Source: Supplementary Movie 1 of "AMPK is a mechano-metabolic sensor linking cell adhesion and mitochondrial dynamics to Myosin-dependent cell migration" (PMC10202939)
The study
The authors compare human cancer cell lines that move individually through soft 3D collagen, and ask how cell shape, adhesion, the actomyosin cytoskeleton and energy metabolism relate to the way the cells migrate.

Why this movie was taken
It is part of the basic description of how migrating cells mechanically interact with the matrix, and is raw material for measuring traction stress by tracking fibres. An untreated HT1080 human fibrosarcoma cell expressing LifeAct-GFP (green, F-actin) is embedded in a collagen I gel. Grey is reflected/backscattered laser light, collected to image the collagen fibres without labelling them. Single panel, 3D rendering of confocal stacks, with an overlaid grid (label: 1 unit = 11.19 µm) and coloured axis arrows at lower left. The printed clock, top right, appears to read hours:minutes:seconds and runs from 0 to about 1 h 20 min. The exact frame interval of this movie is not stated.

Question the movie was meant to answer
How do the cell and the surrounding collagen fibres behave over time, and does the matrix change at all, and if so where?

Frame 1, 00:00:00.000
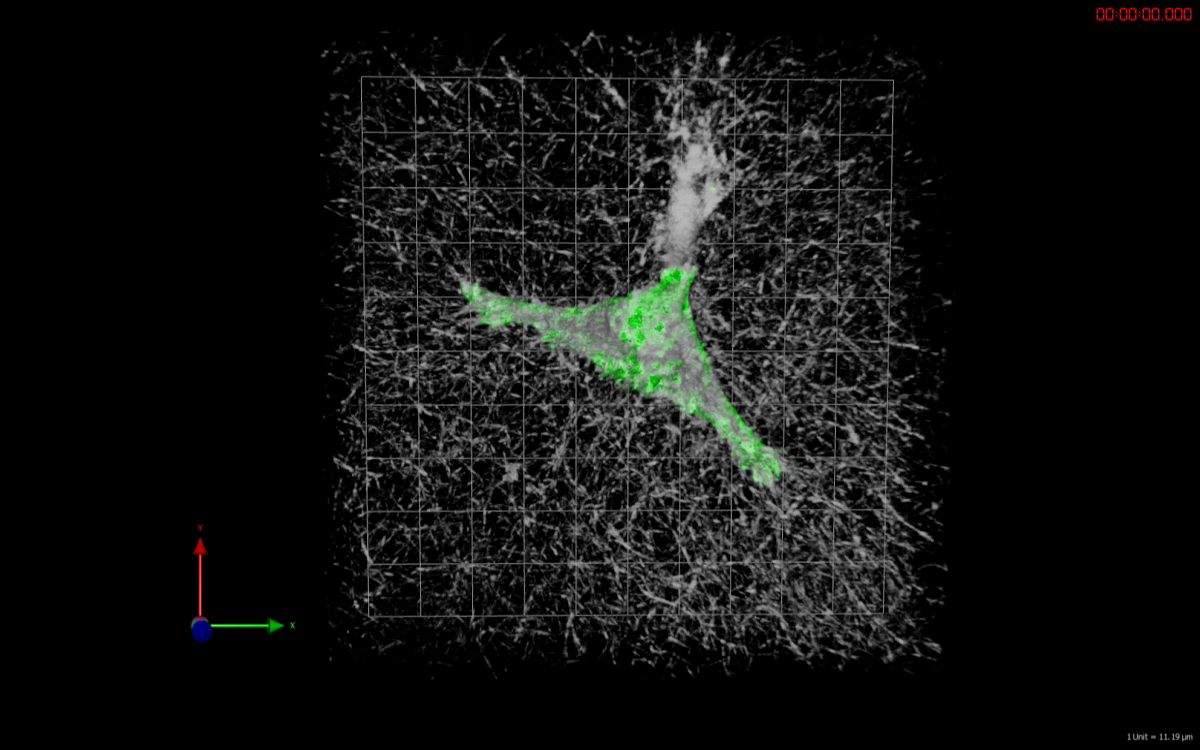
An HT1080 fibrosarcoma cell sits in a collagen I network that serves as both its foothold and its obstacle. In such gels, these cells are known to extend actin-rich protrusions, grip fibres through β1 integrins and pull with actomyosin, while membrane proteases such as MT1-MMP can cut fibres that block the way. LifeAct reports F-actin, and backscattered light shows the fibres, so fibre displacement can reveal where the cell pulls and whether the matrix recovers afterwards.

The cell is already spread and polarised in the elongated, mesenchymal manner. Two long arms reach into the gel, about 80 µm from tip to tip, with F-actin at their ends, along the taut, concave cell edges and in patches over the body. A third, blunt corner, also rich in F-actin, abuts a dense collagen band some 30 µm long that frays into looser fibres farther out. Elsewhere the mesh looks fairly even, so the matrix has been altered locally before filming began.

The band is probably collagen gathered by contraction, perhaps a track left behind a retracting rear; a small LifeAct-positive speck within it could be a cell remnant. However, a leading protrusion hauling fibres inward could look similar, and one frame cannot show direction. Cell material may also add to the backscatter.

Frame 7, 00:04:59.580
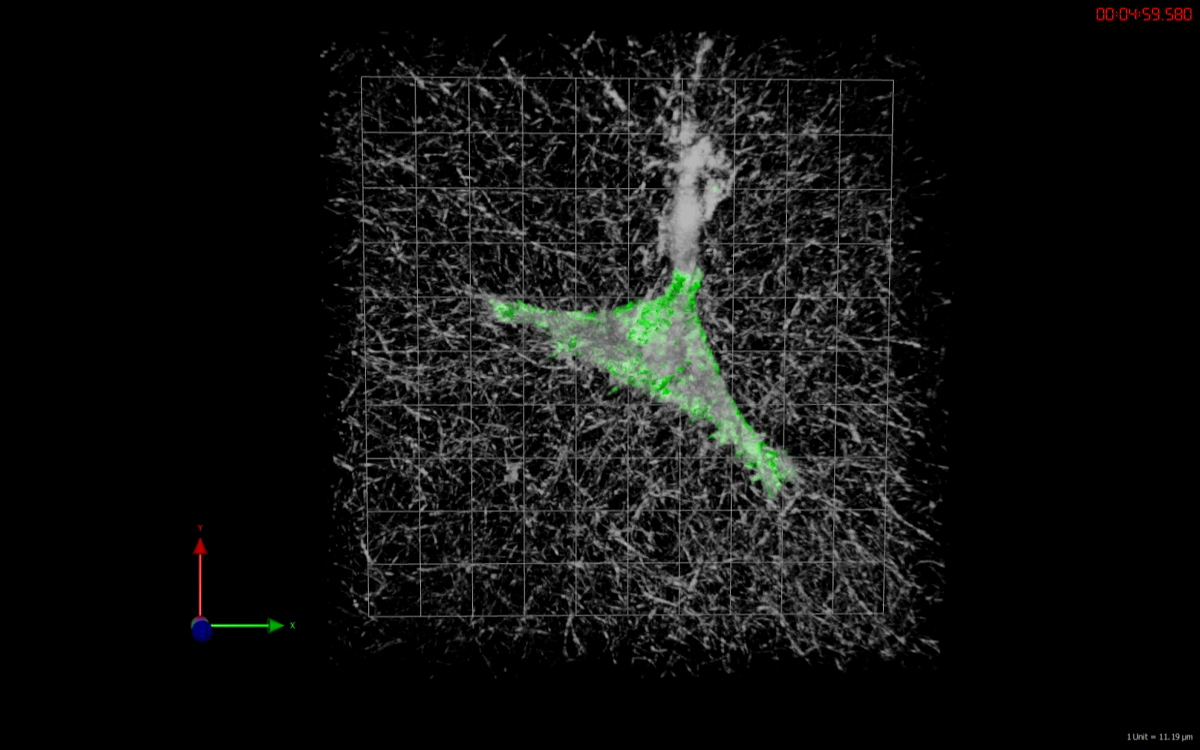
The cell is redistributing its protrusions. One long arm has withdrawn about 7 µm toward the body in five minutes, while the opposite arm has advanced roughly 2 to 3 µm. The body itself has moved 1 to 2 µm toward the advancing arm, so about half of that advance is the cell shifting and the rest is growth of the arm. Such competition is typical of mesenchymal migration: an arm that loses adhesion or actin assembly is probably drawn in by actomyosin, while the other keeps polymerising actin at its tip. Away from the cell, most fibres shift by less than about 0.5 µm, so the withdrawing arm has probably let go or slid rather than dragging a broad patch of gel with it.

The third corner keeps its place against the collagen band but becomes a narrower, F-actin-rich neck, as if under tension between body and matrix. The band beside it looks tighter and more sharply defined, suggesting that fibres are being gathered there, though the speck farther out hardly moves. This supports local pulling at the corner, but does not yet tell whether it is a trailing rear or an active protrusion.

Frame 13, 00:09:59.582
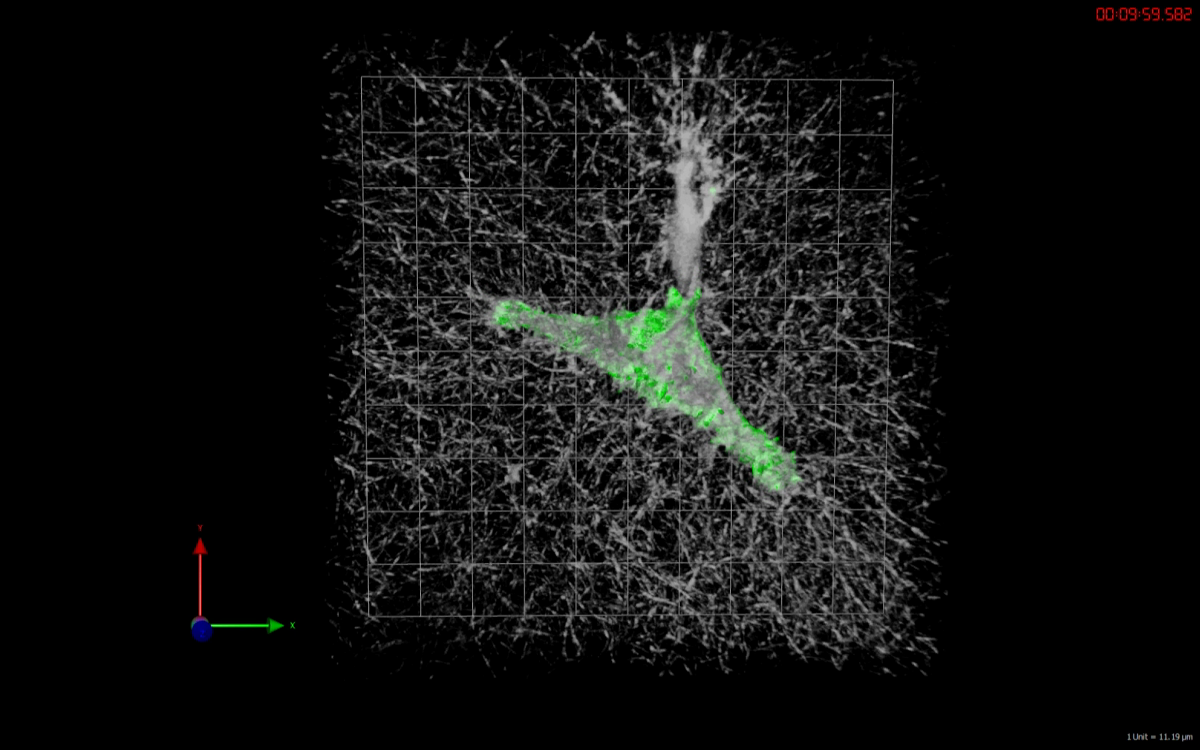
The cell is pulling in its third corner, which now behaves more like a trailing rear than an advancing protrusion. The neck shortens by about 4 µm, leaving two small F-actin-rich prongs on either side of the collagen band's tip. Those prongs are probably the last adhesion sites, still holding fibres while actomyosin draws the membrane between them inward.

The matrix responds along the same line. The near end of the band tapers and follows the cell by 1 to 2 µm, the middle by about 0.5 µm, and the outer fringe scarcely at all. That graded displacement is what a pull applied at the cell and spread along a deformable cable would give. The outer part thins into separate strands without springing back, which fits stretching, though a shift in depth could also alter the backscatter.

The two long arms nearly hold their length. One tip broadens and blunts without clear advance, and the other withdraws only slightly, so its earlier fast retraction has slowed. Fibres beyond the broadened tip move 0.7 to 1 µm toward the cell, so that arm appears to be gripping and pulling too. Other distant fibres shift by only a few tenths of a micrometre.

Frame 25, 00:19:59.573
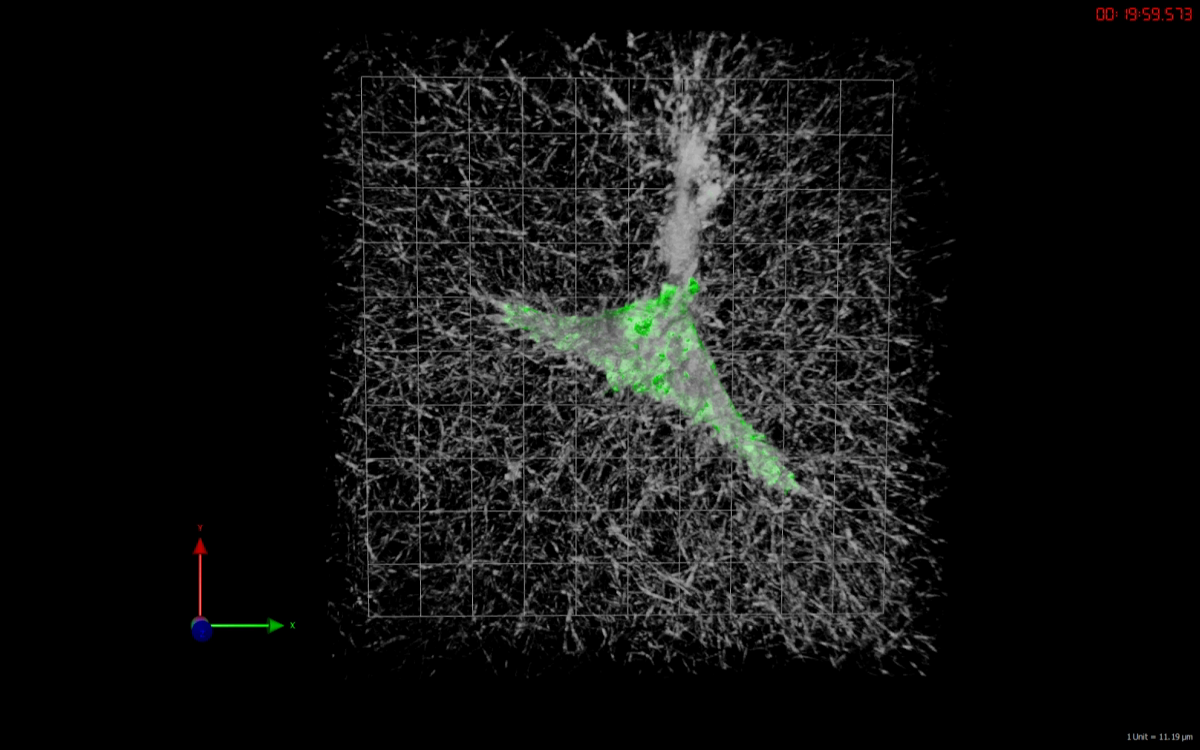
The cell stops pulling in its third corner, so the link to the collagen band now acts more like a held anchor than a steadily retracting rear. The two F-actin-rich prongs stay on the band, and one thickens into a bright knob that ends about 2 µm farther out. Roughly half of that outward step, in the second five minutes, is the whole body shifting about 1 µm toward the band; the rest probably reflects fresh actin assembly at a surviving adhesion. This weakens my earlier trailing-rear reading.

The long arms meanwhile slim down. One loses its blunt, F-actin-rich end within the first five minutes, while its tip barely shifts; the other tapers later and withdraws about 2 µm. During the first five minutes, fibres just beyond both tips move up to about 1 µm toward the cell, so each arm is probably still loaded. Collagen strands line up with both tips, consistent with that tension, although a thinner arm could also simply expose fibres already there.

The band stays dense and its splayed outer strands look more merged. The LifeAct-positive speck loses about two thirds of its signal while the cell dims by only about a fifth, so bleaching alone is unlikely; it may be breaking down or leaving the imaged depth. When the body shifts, fibres near its far flank follow by about 0.5 µm, so the gel is coupled to the cell beyond the band as well.

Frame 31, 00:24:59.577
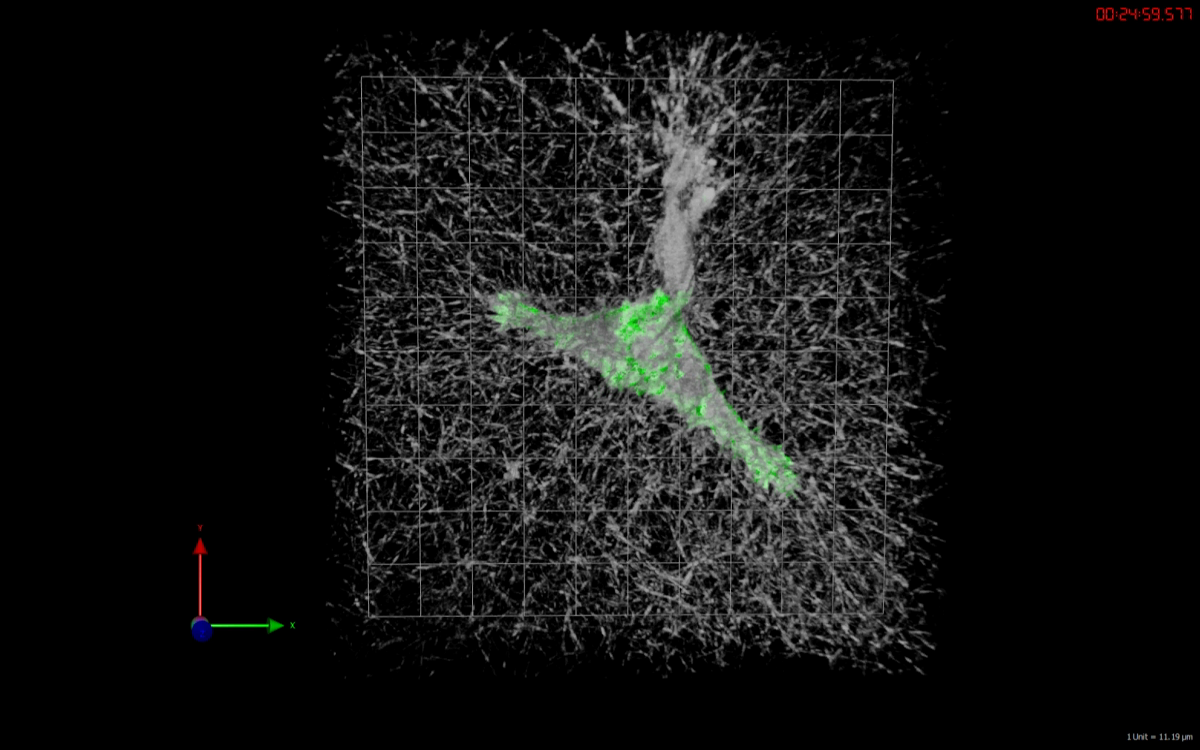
The cell tightens its grip on the gel from all three of its extensions while renewing the ends of its long arms. Fibres beyond one arm tip move about 1 µm toward the cell, those beyond the other 0.5 to 1 µm, and the collagen band about 0.5 to 2 µm, all within five minutes. This convergence is small but coordinated, as expected when actomyosin contracts between several anchored points.

Each slender tip broadens into an F-actin-rich, ragged end with short prongs; one lies about 2 µm farther out, helped by a shift of the body of about 1 µm in that direction, the other only slightly. Arp2/3-driven actin assembly probably restarts there as the cell probes for new fibres, so the slimming I noted was a pause rather than the start of withdrawal, and the renewed tips probably carry load.

At the corner, the bright knob is gone, leaving a faint, thin process on the collagen band, and the cell edge withdraws about 2 µm. That F-actin anchor was short-lived, which brings back the trailing-rear reading, although both arms still compete to lead. The band's near end follows the corner, so attachment persists without the knob. A bright clump farther out moves about 1 µm inward, and gaps open between outer strands, consistent with stretching along the band, though a change in depth could contribute.

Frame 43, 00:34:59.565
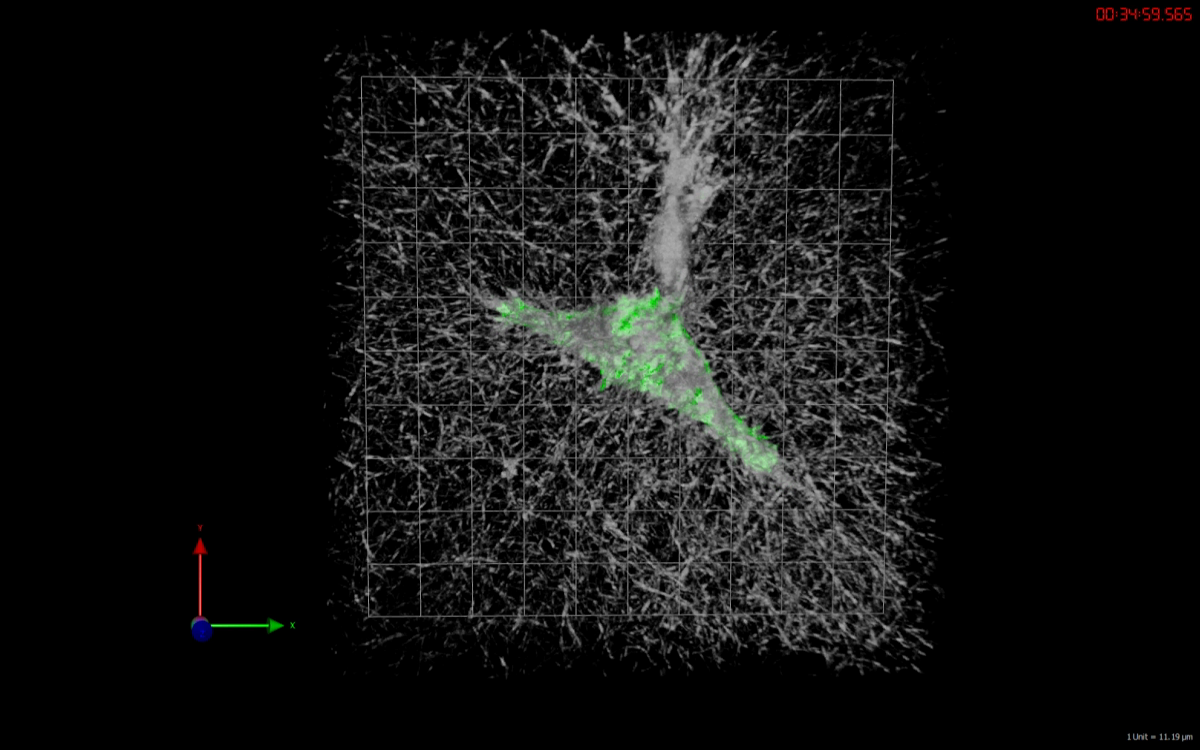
The cell loses ground at one long arm, so the renewed protrusion I described did not last. Over the first five minutes the arm thins to a point but keeps its reach. Its tip then comes in by about 6 µm and ends blunt and F-actin-rich, with small spikes along its flank. About 2 µm of that step is shared by the whole body, which shifts the same way, so the arm itself shortens by some 4 µm. This hold-then-snap sequence suggests that a tip adhesion failed under actomyosin tension, and fibres beyond the tip are left almost where they were. The other arm thins and slips back about 2 µm, then regains about 1 µm, no more than the body's shift toward it.

Beyond the shortened arm, aligned collagen strands now form a streak continuing its axis, like a fainter version of the original band. The arm probably pulled these fibres together while attached, which supports a retraction origin for the band, although withdrawal may simply expose strands already there.

The third corner nearly holds. As the body shifts, the near end of its band moves about 1 µm outward and the outer part stays put. A new F-actin-rich spike emerges from the body opposite the band, perhaps probing a new direction. Fibres within about 15 µm of the cell move with it by about 1 µm and those farther out by about 0.5 µm. The gel may be tethered to the cell, but part of this shift could come from the stage.

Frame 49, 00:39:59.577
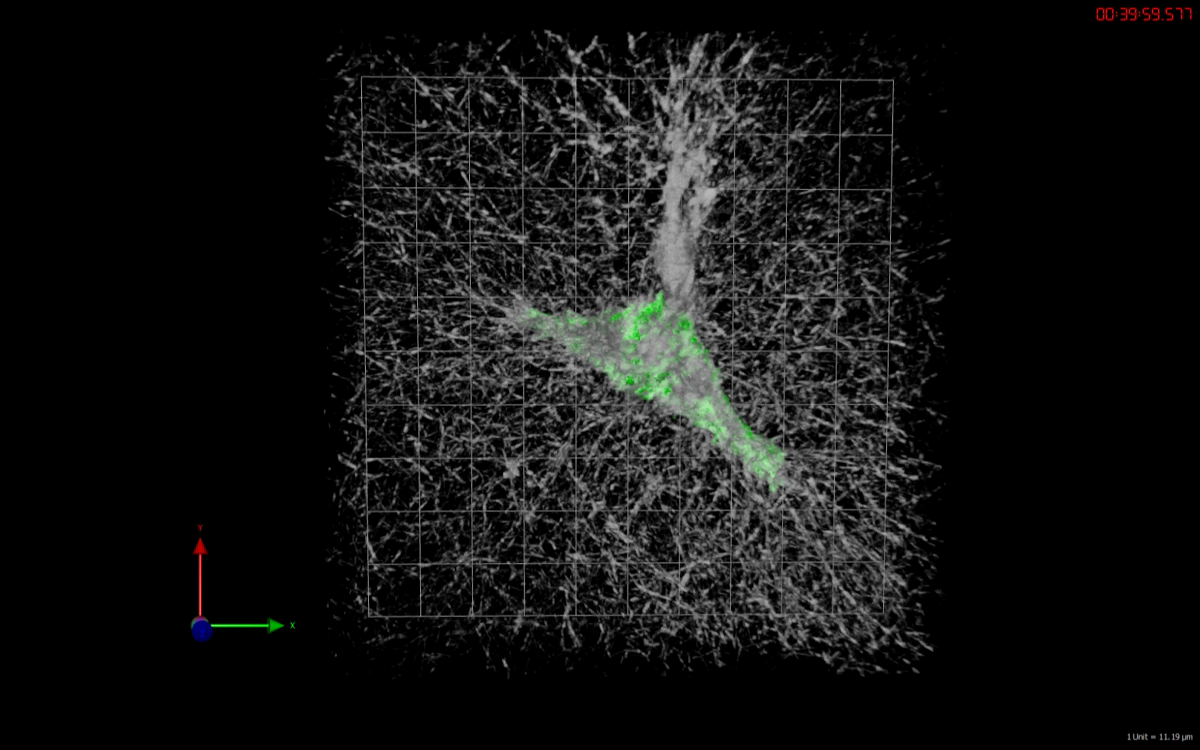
The cell switches which arm it favours. The arm that snapped back last time is rebuilding its tip: its F-actin-rich end splays and sends a short prong about 3 µm farther, back over the collagen streak it had exposed. Roughly 2 µm of this is the body shifting back the way it came, so new outgrowth at the tip is nearer 1 to 2 µm. The fibres evidently remain usable footholds, and actin assembly probably resumed soon after adhesion was lost. The opposite arm withdraws about 6 µm, of which 1.5 µm is body shift, and loses its bright F-actin cap, tapering to a faint point, probably because adhesion and actin assembly there failed together.

Collagen strands converge on the vacated tip, a second case of aligned matrix beyond a withdrawn arm. This strengthens the idea that retraction can make bands, although thin, LifeAct-poor membrane could add to the backscatter.

The spike opposite the original band has gone, so that probe was brief. The third corner slips only about 1 µm and stays attached; the band's near end follows by about 1 µm while its outermost part does not, and narrow gaps open among the outer strands, consistent with stretching or a depth change. Fibres near the cell move back with it by about 1 µm, farther ones by about half that, undoing the previous displacement. That reversal is what an elastic gel would do, but a stage shift in the previous stack would look the same.

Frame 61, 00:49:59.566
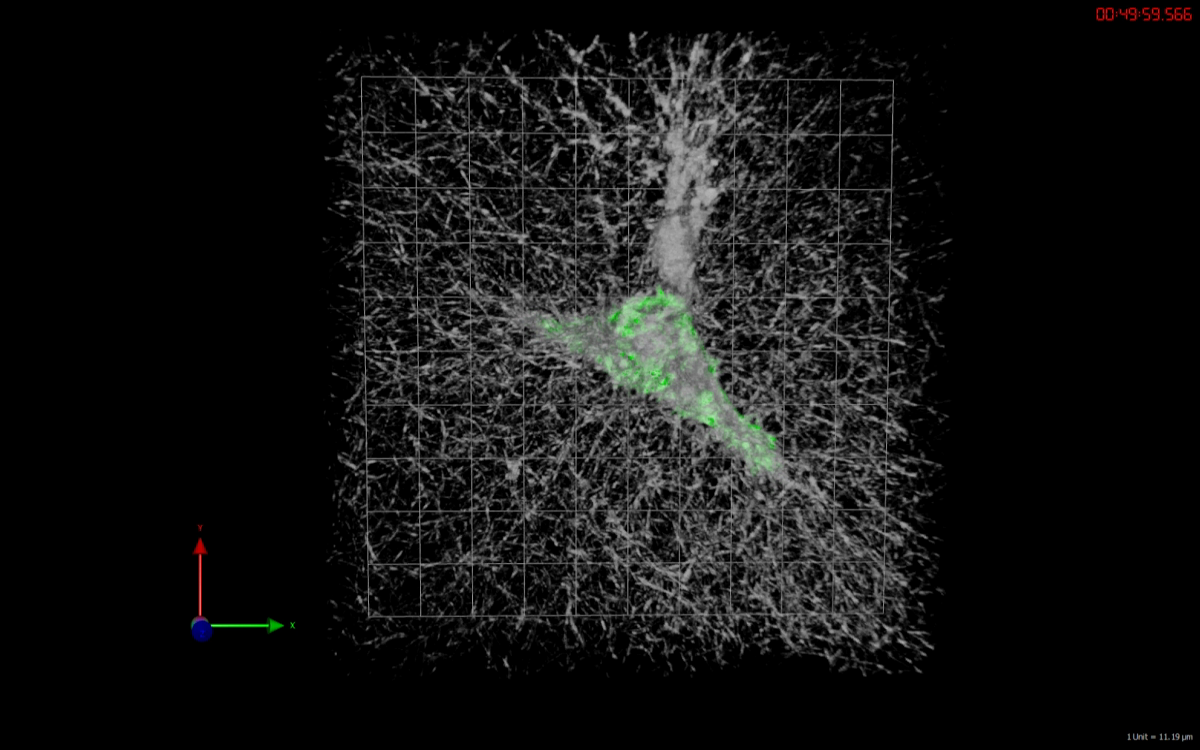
The cell is losing reach at both long arms while building a new F-actin rim at its third corner. The arm that had already lost its bright cap withdraws another 3 to 4 µm within five minutes, then largely holds. The opposite arm loses its new prong, about 3 µm, in the same five minutes and then holds too, so its rebuilt foothold was temporary. The aligned collagen beyond it is again exposed, so the fibres stay aligned as the tip withdraws.

At the corner, the gap between the two prongs fills with a curved, F-actin-rich edge that moves outward by up to about 3 µm on one side. The body shifts about 1 µm in the same direction, so only part of this is new edge. Local actin assembly probably makes a broad ruffle here, although cortical rounding is possible. This weakens the simple trailing-rear reading.

The band's near end narrows and shifts up to about 1 µm away from the body's former position while its outer part stays still, so the stretched band is probably relaxing a little as the corner moves toward it. Fibres on the far side of the cell follow the body by about 0.4 µm; others barely move.

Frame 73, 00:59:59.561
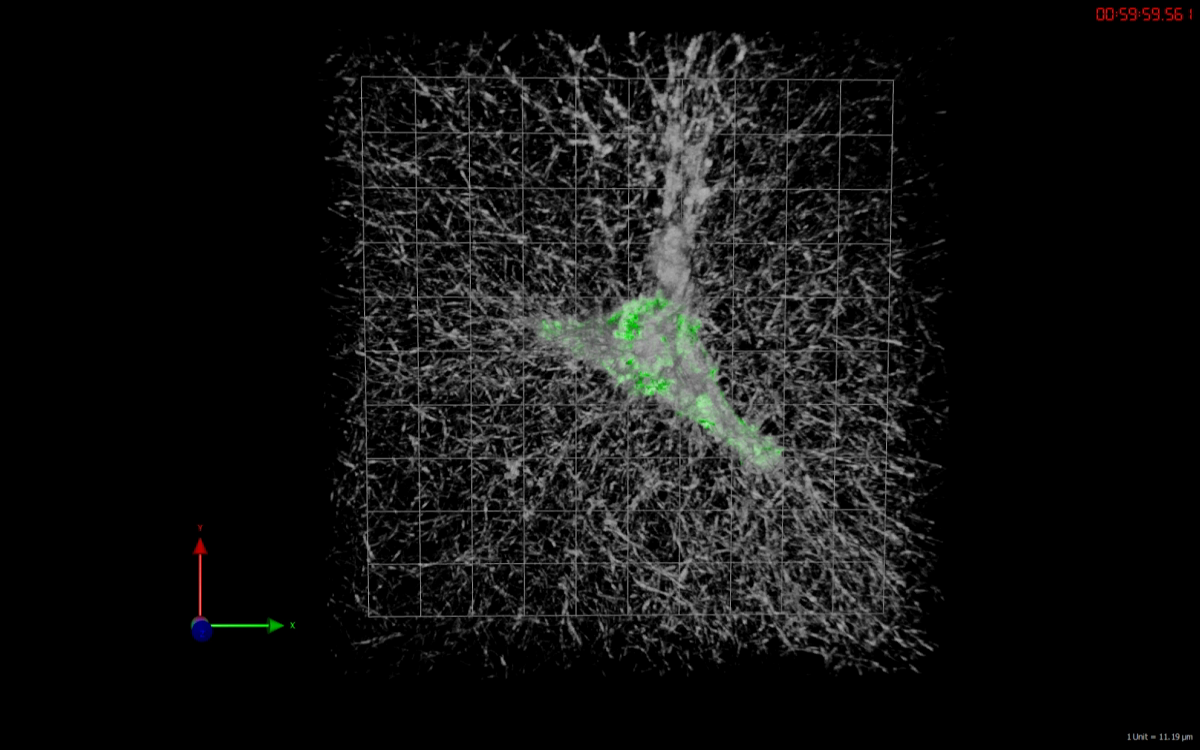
The cell draws its third corner back in, so the F-actin rim I described was short-lived. Within five minutes the rim withdraws about 2 µm and breaks open where the collagen band meets it; it then mostly holds as F-actin gathers in brighter patches on the shoulder beside the gap and along the opposite side of the body. This probably reflects a ruffle collapsing under actomyosin tension.

The band's near end follows by 1 to 2 µm, while the clump farther out moves less than 1 µm and the gap between its strands lengthens. The band is therefore still attached and probably stretched again; any earlier outward relaxation did not last.

Both long arms slim but nearly keep their reach, and by the end each has a more compact F-actin tip, suggesting renewed actin assembly. The collagen streak beyond one tip becomes fainter and looser, hinting that this weaker alignment is partly reversible, unless thin membrane or depth contributed. Distant fibres stay in place.

